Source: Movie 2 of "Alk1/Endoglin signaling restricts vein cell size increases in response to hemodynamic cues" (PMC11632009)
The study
The authors image the main artery (dorsal aorta) and main vein (posterior cardinal vein) in living zebrafish embryos, measure vessel diameters and endothelial cell shapes, and test how blood flow and the BMP pathway components Endoglin and Alk1 affect them.

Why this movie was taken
It belongs to a time-lapse set comparing tail artery and vein in wildtype and eng (endoglin) mutant embryos, in anterior and posterior tail segments. The file's caption does not say which genotype or segment this one shows. Single greyscale panel, confocal, embryo in agarose with tricaine at 28.5 °C. The signal is a fluorescent endothelial reporter; the exact line is not stated for this movie, but lines used include fli1a:lifeactGFP (actin) and fli1a:nEGFP (nuclei). Printed clock 50 to 72 hpf (hours post fertilization), 23 frames, so about one per hour. Scale bar 20 µm.

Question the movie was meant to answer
How do the diameters of the tail artery and tail vein change over this period, and does this depend on genotype?

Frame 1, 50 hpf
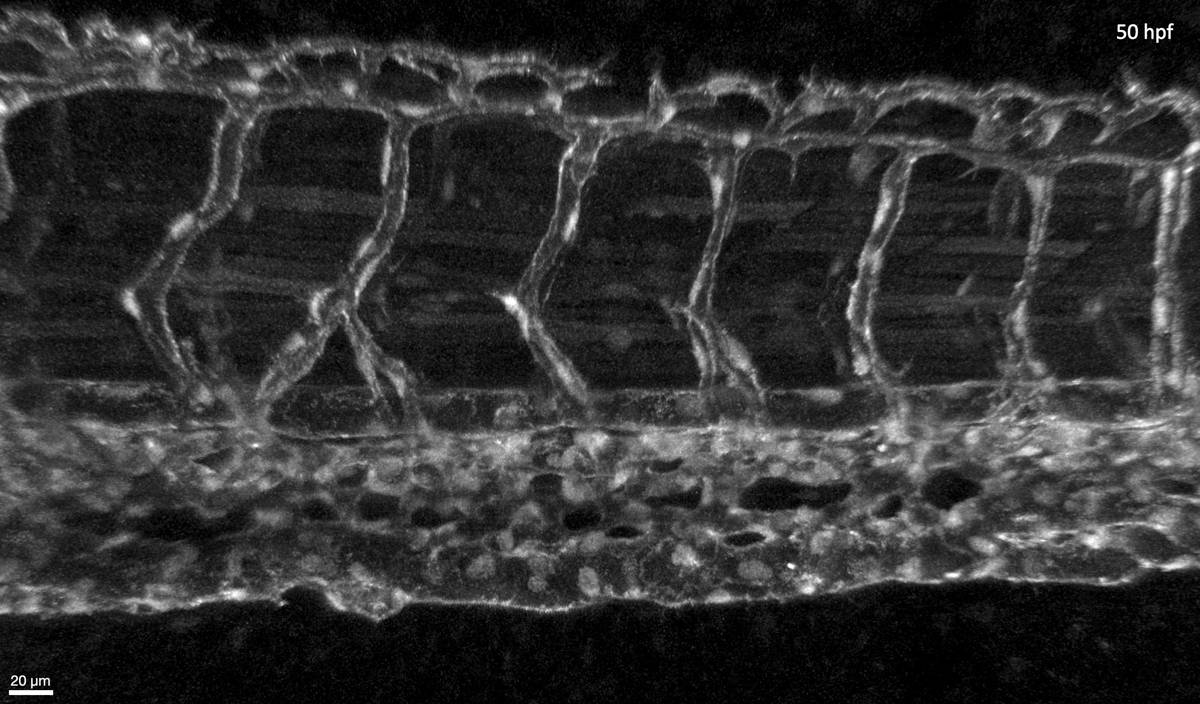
The tail circulation is a loop whose vessels must match their calibre to the blood they carry. The caudal artery, continuing the dorsal aorta, takes blood tailward; intersegmental vessels carry some of it up between the muscle blocks to the dorsal longitudinal vessel, while the rest turns into the caudal vein and its plexus and returns to the heart. Endothelial cells sense flow and respond by changing shape, migrating or rearranging. Endoglin, a BMP co-receptor acting with Alk1, helps link flow to these responses; in earlier zebrafish work its loss led to enlarged endothelial cells and wider vessels. The experiment asks how artery and vein calibre change between 50 and 72 hpf with or without Endoglin; this embryo's genotype is not given.

At 50 hpf the circuit is already built. The artery is a single tube roughly 20 µm across, and many intersegmental vessels show paired walls around a lumen. Some fork at their base, perhaps where venous sprouts have joined them or where left and right vessels overlap. Below, the vein is still a plexus: endothelium surrounds unlabelled gaps above a broader ventral channel. Rounded cells there may be blood cells or their precursors, since this is caudal haematopoietic tissue. Flow itself cannot be judged from one still.

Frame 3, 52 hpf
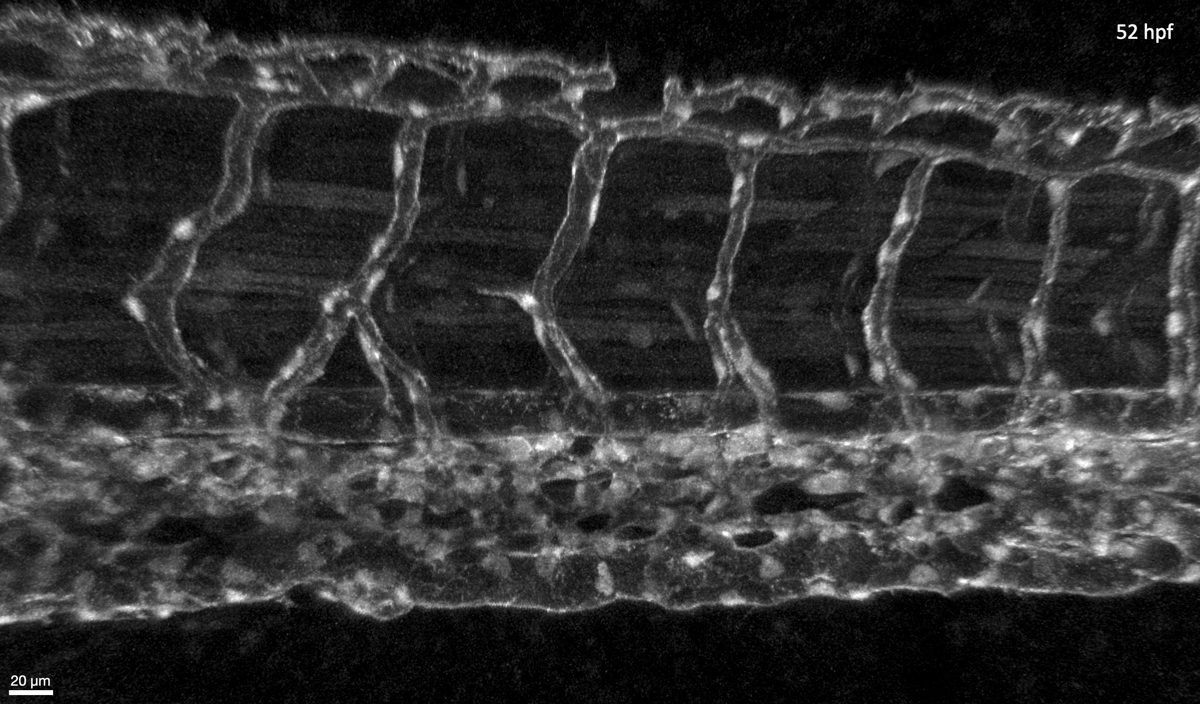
The arterial and venous trunks hold their calibre over these two hours, so any flow-dependent resizing is too slow or too small to detect yet. The caudal artery stays near 20 µm across, and the vein remains a plexus around its larger unlabelled gaps, with the broad ventral channel still below.

Individual cells are more active. At the bend of one intersegmental vessel, about midway up the muscle block, an endothelial cell lengthens a short protrusion into a thin process about 20 µm long while the vessel's own lumen stays open. It runs along the approximate level of the horizontal myoseptum, so it may be a sprout, or a lymphatic precursor using that vessel as a guide; lymphatic precursors gather there at this age in other zebrafish work. The forked vessel bases persist.

In the ventral channel, the rounded cells no longer hold the same arrangement and fewer stand out. They have probably moved, consistent with blood cells or loosely attached precursors, though hourly images cannot trace them.

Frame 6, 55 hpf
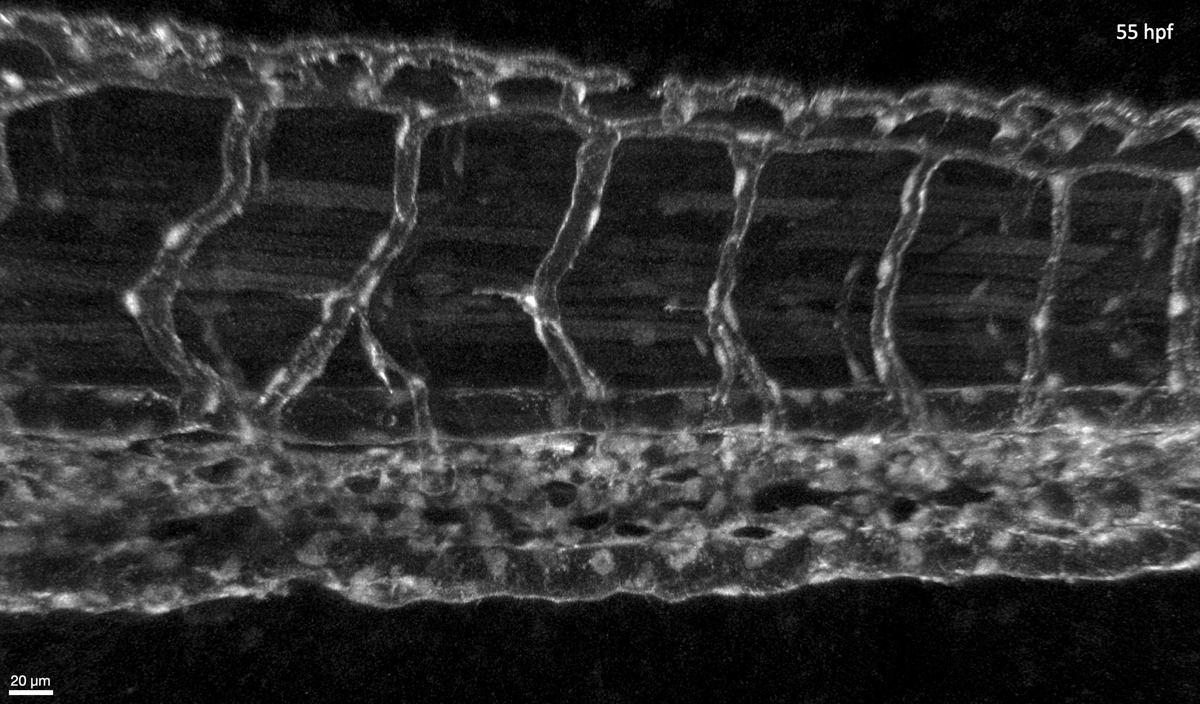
The trunk vessels hold their calibre while one intersegmental vessel remodels its connections. From the fork, two strands diverge tailward: an inner one that ends over the artery, and an outer one that joins a short two-walled tube crossing the artery into the plexus. At 53 hpf the inner strand is a bright, straight spike reaching well over the artery; by 55 hpf its tip has withdrawn to the artery's roof. The outer strand thins but still joins the tube below, and the headward limb stays open. The spike may be one wall of the tailward limb collapsing, or a separate root letting go of the artery. Endothelial cells are probably pruning the venous connection, which in other zebrafish work leaves the vessel arterial (PMC6737902), though flow is not visible and a cell migrating off the limb could look similar.

The myoseptal process persists, and two neighbouring vessels now send out fine, short processes at about the same level and in the same direction. That suggests a shared cue, but does not separate sprouts from lymphatic precursors. Farther tailward, between two intersegmental vessels, an isolated cell is replaced at 54 hpf by two smaller ones side by side, perhaps a division, though a fainter neighbour was already nearby. The artery stays near 20 µm; in the plexus, one large gap flattens, so endothelium there is still rearranging.

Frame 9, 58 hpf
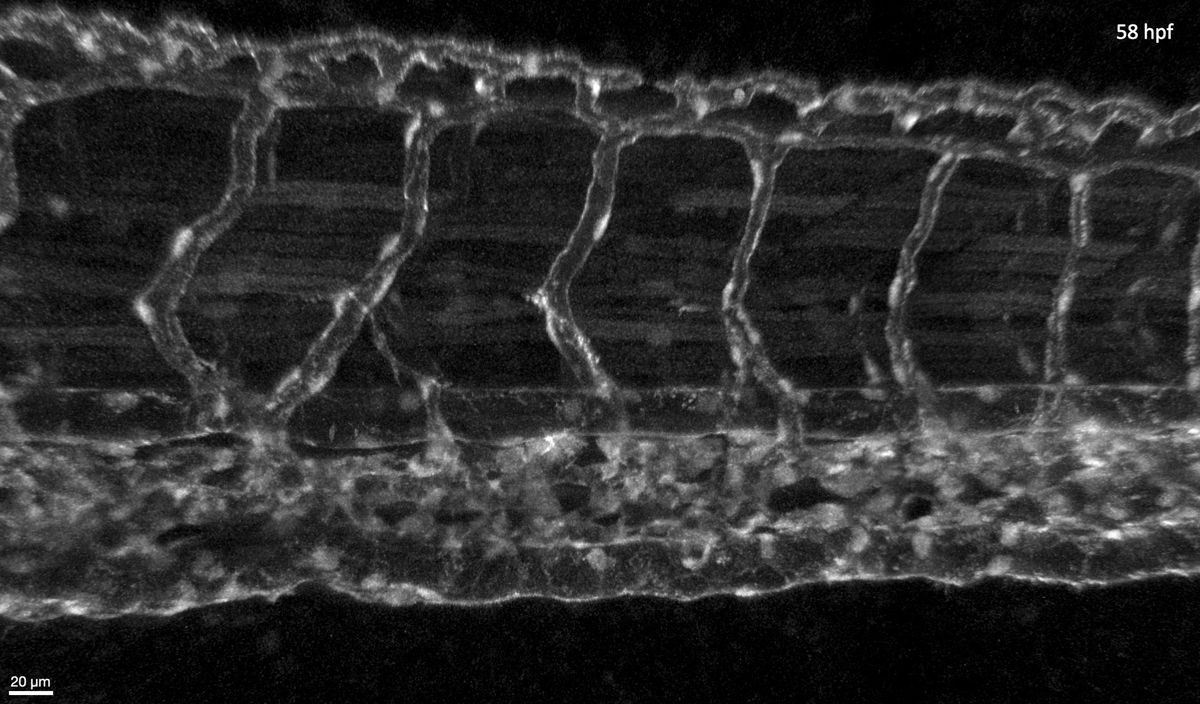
The circuit is simplifying: the tailward limb of the forked vessel loses calibre, while the artery still holds near 20 µm. The spike merges with the outer strand, leaving one thin thread from the fork to the stump by 58 hpf. The stump itself does not withdraw: it remains a two-walled tube crossing the artery, broader where it enters the plexus. Endothelial cells have probably left the upper part of the limb for the open vessel, so collapse is on the side of the fork while the venous end keeps its lumen. The headward limb remains open.

The myoseptal process proves temporary. It lasts until 57 hpf, then pulls back to a short spiky stub by 58 hpf, so this cell was probably probing rather than founding a branch. A neighbour's process now lies apart from its vessel, perhaps as a detached fragment or small cell, or with too thin a link to see.

In the plexus, several small gaps disappear, while one already present beneath the artery enlarges from 56 hpf. The endothelium is still rearranging, without a clear change in the ventral channel's calibre. A few narrow upright streaks appear inside the artery at 56 and 58 hpf, where earlier frames mostly showed rounded cells; these are probably labelled blood cells moving while they are scanned, the first hint of flow.

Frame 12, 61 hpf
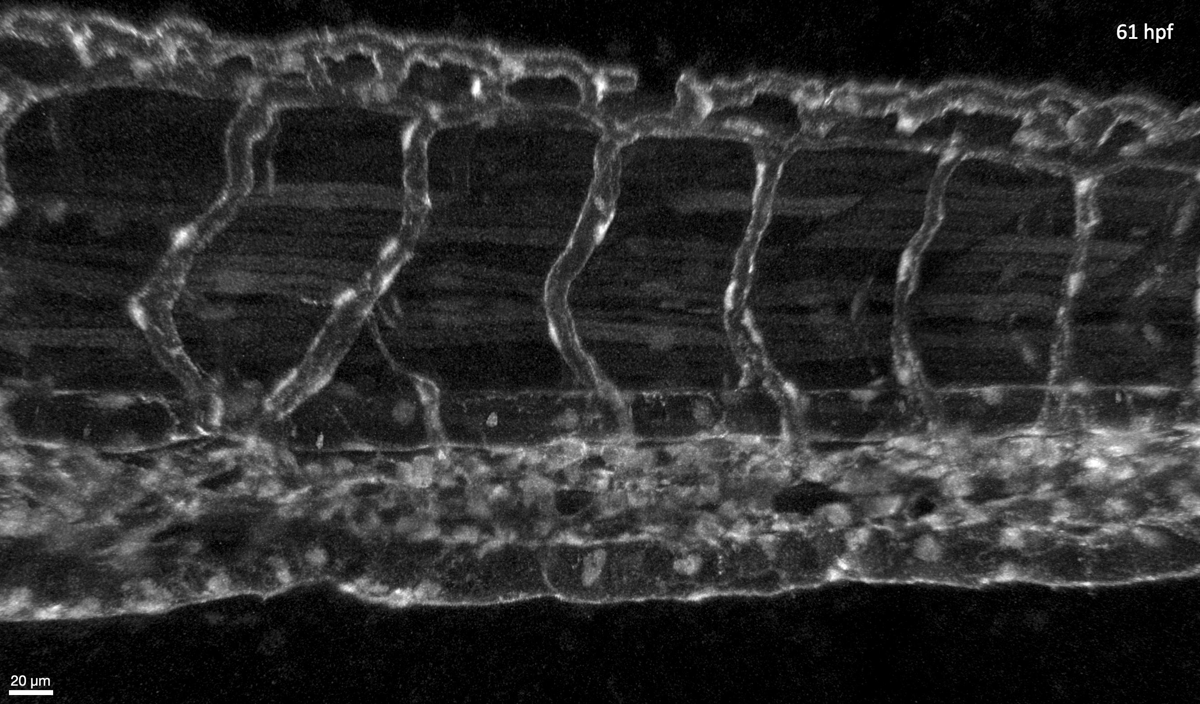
One side branch now loses a root. Two intersegmental vessels tailward of the forked one, the vessel's base had two limbs, and its headward limb showed two walls until 57–58 hpf. At 59 hpf this limb is a single bright strand stretched over the artery; by 60 hpf its tip has pulled back to the artery's roof, and at 61 hpf only a stub remains. Endothelial cells have probably collapsed this root and withdrawn into the vessel. The remaining limb crosses the artery to the plexus; if the lost root was the arterial one, the vessel is becoming a vein, as when three-way connections resolve in other zebrafish work (PMC6737902), but where each root opens is not resolved.

In the forked vessel, pruning slows: the stump narrows to a compact tube with a tapered top, and a thin strand still joins it to the fork at 61 hpf. At the myoseptal level, one vessel resorbs its spiky stub by 59 hpf. A neighbour's apparently detached process reaches nearly back to its vessel at 59–60 hpf, favouring a link too thin to see, and the forked vessel again extends a fine headward process by 61 hpf.

Several spindle-shaped cells lie in the artery from 59 hpf, and for one frame cells in the ventral channel are drawn out over 40 µm or more, so blood is probably passing through both trunks. Both remain near their earlier calibre, the artery at most about 1 µm wider. The gap beneath the artery shrinks by 60–61 hpf, as endothelium or blood precursors probably fill it.

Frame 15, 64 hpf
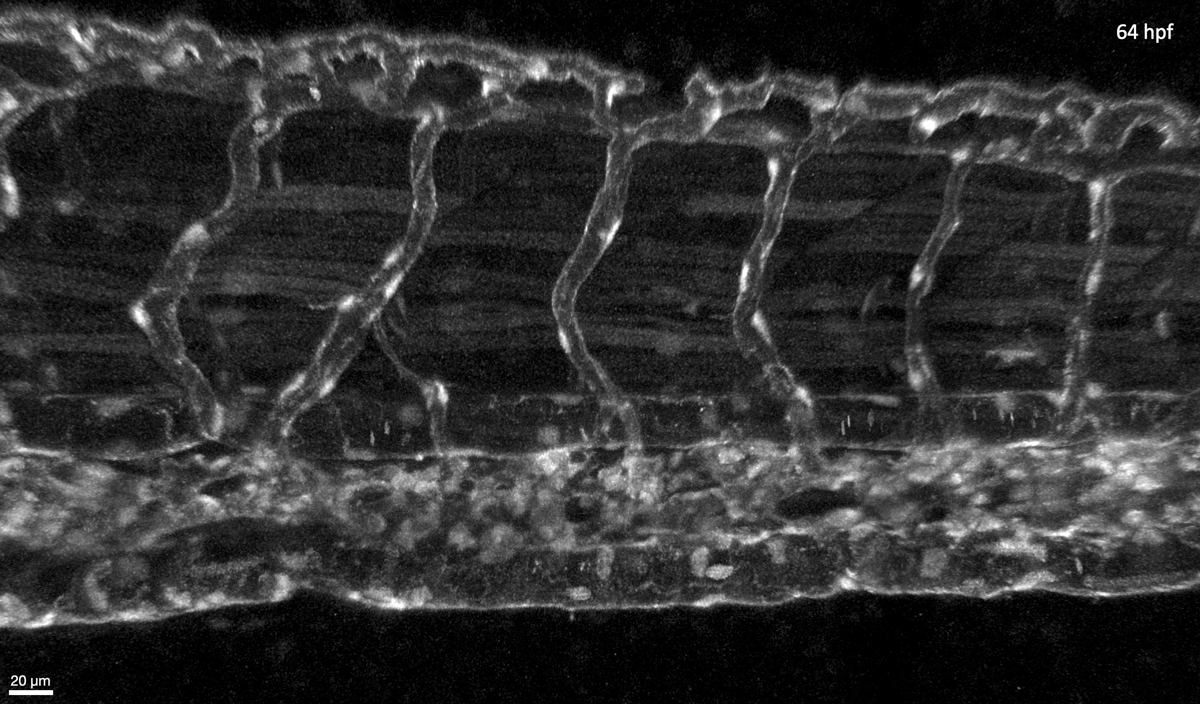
Signs of flow in the artery strengthen: by 63–64 hpf, several narrow streaks lie in its lumen at once, as expected if labelled blood cells move fast enough to be distorted while the confocal scans them. More labelled cells entering the circulation would have a similar effect. The ventral channel still contains mostly rounded or oval cells, but some are drawn out at 64 hpf, so slow passage and loose attachment probably coexist. None of this gives a speed. Both trunks are slightly wider than at 58 hpf: the artery by about 2 µm, to about 20–21 µm in its middle and tailward parts and more headward, and the ventral channel from about 23 to 26 µm. The change is small but has the same sign along most of their length.

Two vessels tailward of the forked one, the stub of the lost headward root is absorbed by 63 hpf, leaving a single smooth tube to the plexus. This pruning is complete, whereas that of the forked vessel has stalled: its thin strand persists between the open limb and the venous stump through 64 hpf, perhaps as a collapsed link that could still regress. Its headward myoseptal process also persists.

Above the tailward artery, an isolated cell lies near the vessel's roof at 63 hpf, and one higher up is stretched lengthwise at 64 hpf. If these are the same cell, it is probably migratory, either a lymphatic precursor or a labelled myeloid cell.

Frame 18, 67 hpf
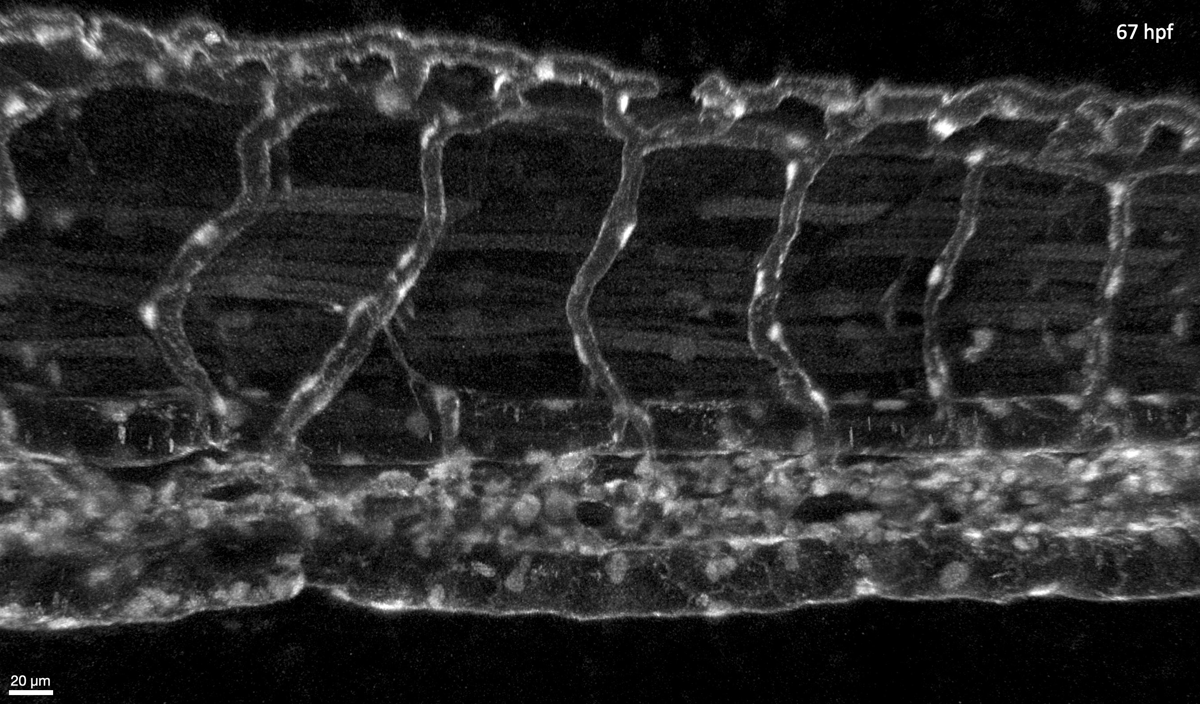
Both trunk vessels are now widening. The artery gains roughly 1 µm between 64 and 67 hpf, reaching about 21–22 µm in its middle and tailward parts and nearer 28 µm headward, and the ventral channel goes from about 26 to 28 µm. Endothelial cells probably enlarge or spread as flow continues, though cell outlines are not resolved. Arterial streaks recur throughout, and some cells in the ventral channel again appear smeared or comb-like at 65–66 hpf, as expected if they drift past while being scanned. Many others stay rounded, so slow passage and loose attachment probably coexist.

In the forked vessel, the endothelial strand becomes finer and straighter but still reaches the venous stump, whose tapered top broadens into a blunt end with two apparent walls by 67 hpf. The stump's cells have probably relaxed or rearranged around a blind lumen; reopening looks unlikely while the link stays so thin. The same vessel's headward myoseptal process shortens to a stub, another temporary probe. The next vessel tailward, which crosses the artery to the plexus, now shows a second, thin headward limb over the artery, so its base is forked too.

Above the tailward artery, isolated cells change place and shape hourly, and a compact one lies beside an intersegmental vessel by 67 hpf. Such rapid turnover favours roaming myeloid cells over lymphatic precursors, although individual identities cannot be followed.

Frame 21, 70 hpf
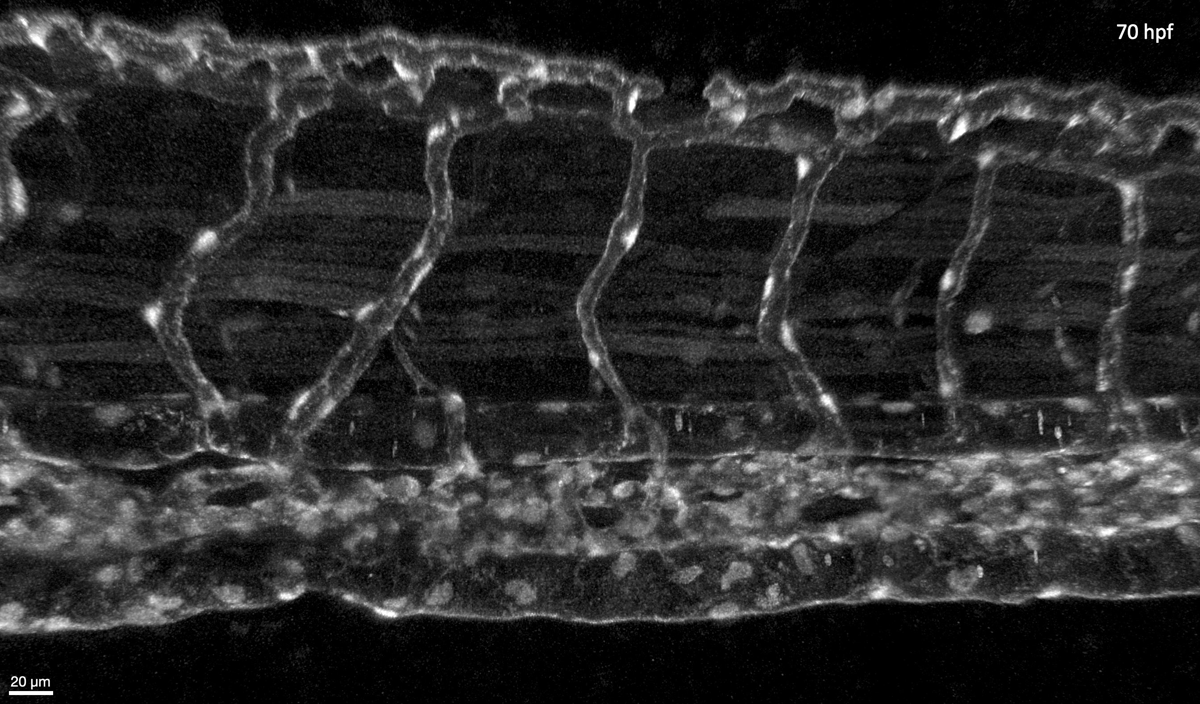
The artery roughly holds the wider calibre it has reached, about 21–23 µm in its middle and tailward parts and nearer 28 µm headward, while the ventral channel continues from about 28 to 30 µm. The vein therefore keeps enlarging when the artery has nearly stopped. Streaked blood cells recur in the artery and tailward ventral channel, consistent with continuing flow.

Pruning of the forked vessel now looks less certain. Its stump loses the blunt, two-walled end and narrows by 69–70 hpf, while the strand thickens and runs continuously into the stump's tapered top. Endothelial cytoplasm or a cell has probably shifted along the link, so the relaxed blind lumen I inferred was temporary at best. No open lumen is resolved, so reopening remains speculative.

The next vessel tailward keeps both basal limbs: a broad two-walled one across the artery into the plexus, probably its venous connection, and a thin headward one ending over the artery. Higher up, its tube is slightly narrower, about 10.5 µm against 13 µm some ten hours earlier. Isolated cells above the artery keep relocating, rounding and elongating from hour to hour, again favouring roaming myeloid cells.

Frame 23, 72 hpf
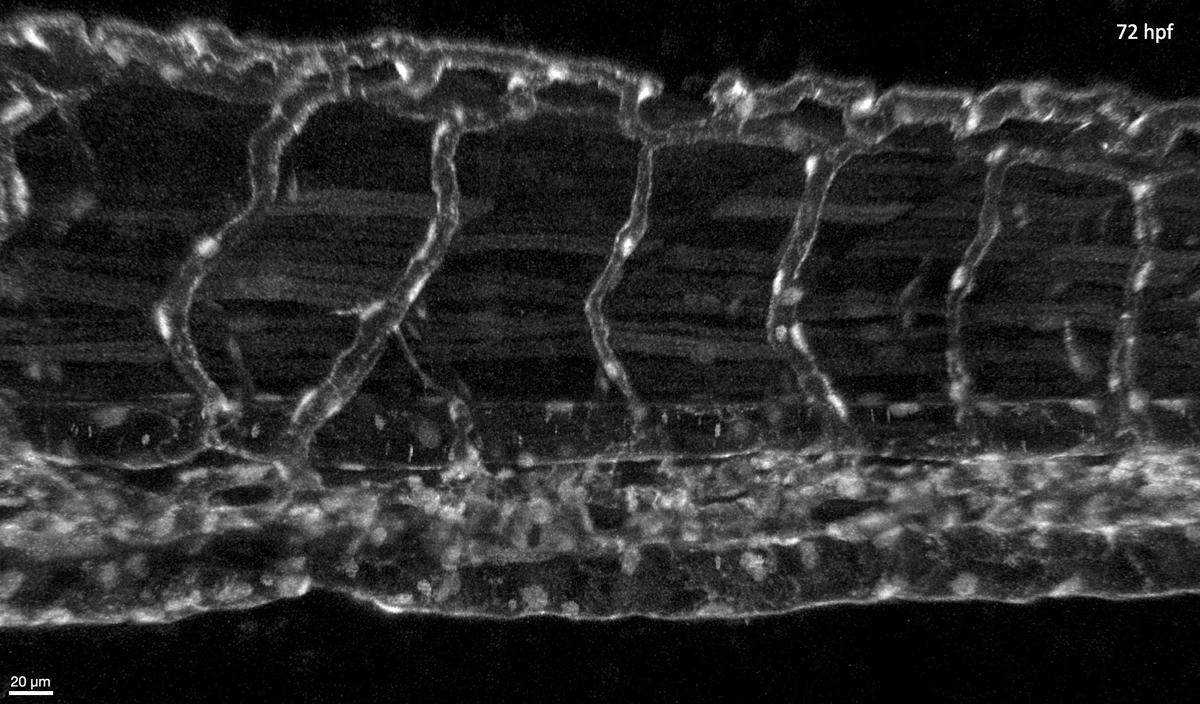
The artery keeps the calibre it had at 70 hpf, and the ventral channel stays near 30 µm. Both are wider than at the start, so the trunks enlarge while the side connections are rearranged. Short streaks recur in the artery, so blood probably still flows; one embryo of unstated genotype cannot by itself test Endoglin's role.

The intersegmental vessel next to the forked one changes most. Its broad limb into the plexus fades at 71 hpf and is no longer distinct at 72 hpf, and its thin headward limb over the artery shortens as well. Over the same two hours its tube above narrows from about 10.5 to 8 µm, as expected if it loses inflow or outflow, although a limb leaving the imaged depth could look similar. In the next vessel tailward, which had earlier lost one root, two rounded cells lie at the bend at 72 hpf, probably blood cells within its lumen.

The forked vessel keeps its thin strand to a narrow venous stump, so pruning remains incomplete at 72 hpf. It re-extends a short, spiky headward process, more probing at the myoseptal level.

A rounded cell beside a tailward vessel flattens, then disappears, as expected of roaming myeloid cells. One elongated cell stays put, so not all isolated cells behave alike.

